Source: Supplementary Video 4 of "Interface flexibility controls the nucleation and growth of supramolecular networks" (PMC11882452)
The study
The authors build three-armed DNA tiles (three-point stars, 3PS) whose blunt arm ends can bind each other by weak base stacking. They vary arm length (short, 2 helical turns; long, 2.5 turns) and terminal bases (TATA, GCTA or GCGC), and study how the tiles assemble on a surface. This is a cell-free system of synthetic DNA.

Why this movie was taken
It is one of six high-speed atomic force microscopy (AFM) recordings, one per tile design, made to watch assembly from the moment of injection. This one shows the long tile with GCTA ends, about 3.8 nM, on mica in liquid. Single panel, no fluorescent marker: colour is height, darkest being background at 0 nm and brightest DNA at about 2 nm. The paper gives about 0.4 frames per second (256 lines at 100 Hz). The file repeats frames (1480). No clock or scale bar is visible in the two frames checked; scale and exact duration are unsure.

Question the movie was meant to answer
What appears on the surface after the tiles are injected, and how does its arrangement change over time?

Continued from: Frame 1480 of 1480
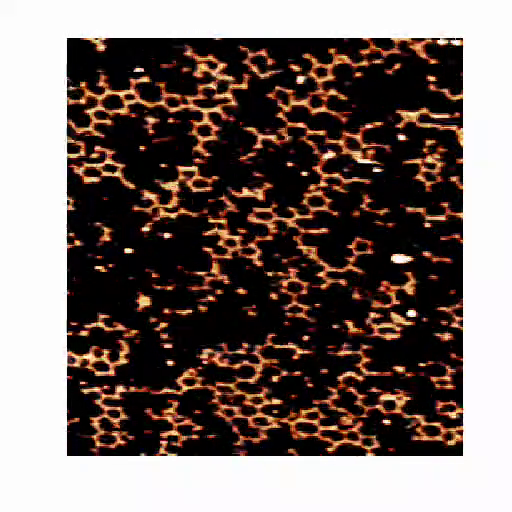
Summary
The system is a set of three-armed DNA tiles that stick to mica loosely enough to move and join through weak, reversible stacking of their blunt ends. Times assume about 0.4 scans per second, giving roughly 21 minutes in all. The opening view looks empty, but a tall object probably masks it: spots and short chains fill the very next scan, so landing was not recorded. By about 2.6 minutes (frame 187), tiles had formed branched clusters and a closed ring. By about 5 minutes rings shared edges, and by about 11 minutes (frame 781) small ring patches lay among long branched chains and fragments. DNA-covered area rose throughout this time, from about 3% to 11–12%, so tiles kept landing as they joined; part of the rise came in steps when the scanned area moved, and these may be partly imaging. Coverage then levelled near 11–14%, and tiles mainly exchanged partners, with rings opening and re-closing over seconds to tens of seconds. A local honeycomb of about eight to ten uneven rings formed near 15 minutes (frame 1084) and wore back at its edge. Rings became fewer across the field for a few minutes, partly perhaps because the image faded, and then recovered. The last minute holds more closed rings than frame 781. No regular lattice spread.

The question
After injection, spots and short chains are the first things seen, followed by branched chains, closed rings and edge-sharing ring networks. The arrangement becomes more connected while staying uneven and reversible. The movie answers this clearly for the overall course: compare frame 4 (spots and short chains), 187 (first clusters and ring), 373 (fused rings), 781 and 997 (patches among chains) and 1480 (wide ring network). It does not show the landing of the first tiles, and only partly shows how individual tiles move, because small ones blur and identity is lost between scans. It cannot by itself show the effects of arm length or end sequence, or whether a lattice would form later. As a comparison, the recording of the short tile with the same ends finishes with broad honeycomb patches, at a higher coverage.

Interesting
First, rings of unequal size coexist, including apparent five-sided and oversized ones, and one wide loop lasted inside a patch. Flexible arms or centres may let chains close early, and the uneven rings may then block a lattice. Strong adhesion to mica is a rival explanation: in other work on three-point stars, surface attachment affected crystalline order more than flexibility at the arm ends did, and sodium competing with magnesium gave nearly defect-free lattices [PMC11533158]. Confidence is high for the mixed sizes and low for the cause. Test by counting ring sizes and lifetimes in stiffer tiles and at several sodium levels.

Second, rings often re-form where rings have just opened. Neighbouring stacks or local mica adhesion may keep tiles nearby. One six-sided ring lasted while it shared an edge, on and off, with a second ring, and was lost about 20 seconds after that neighbour went. Confidence is moderate, since tile identity is unknown. Test with height-marked tiles and faster scanning, comparing re-closure with chance encounters.

Third, tall objects distort the record more clearly than they disturb the tiles. They faded or blanked several scans, as in frames 241 and 661, yet one ring pair outlasted an object that appeared on it, and one patch was already opening before an object arrived. Confidence is high for the masking and moderate that objects did not start these losses. The effect of scanning itself stays open; similar rings in the area newly exposed at frame 1126 argue weakly against it as the cause of order. Test by comparing with rarely scanned areas and varying tip force.

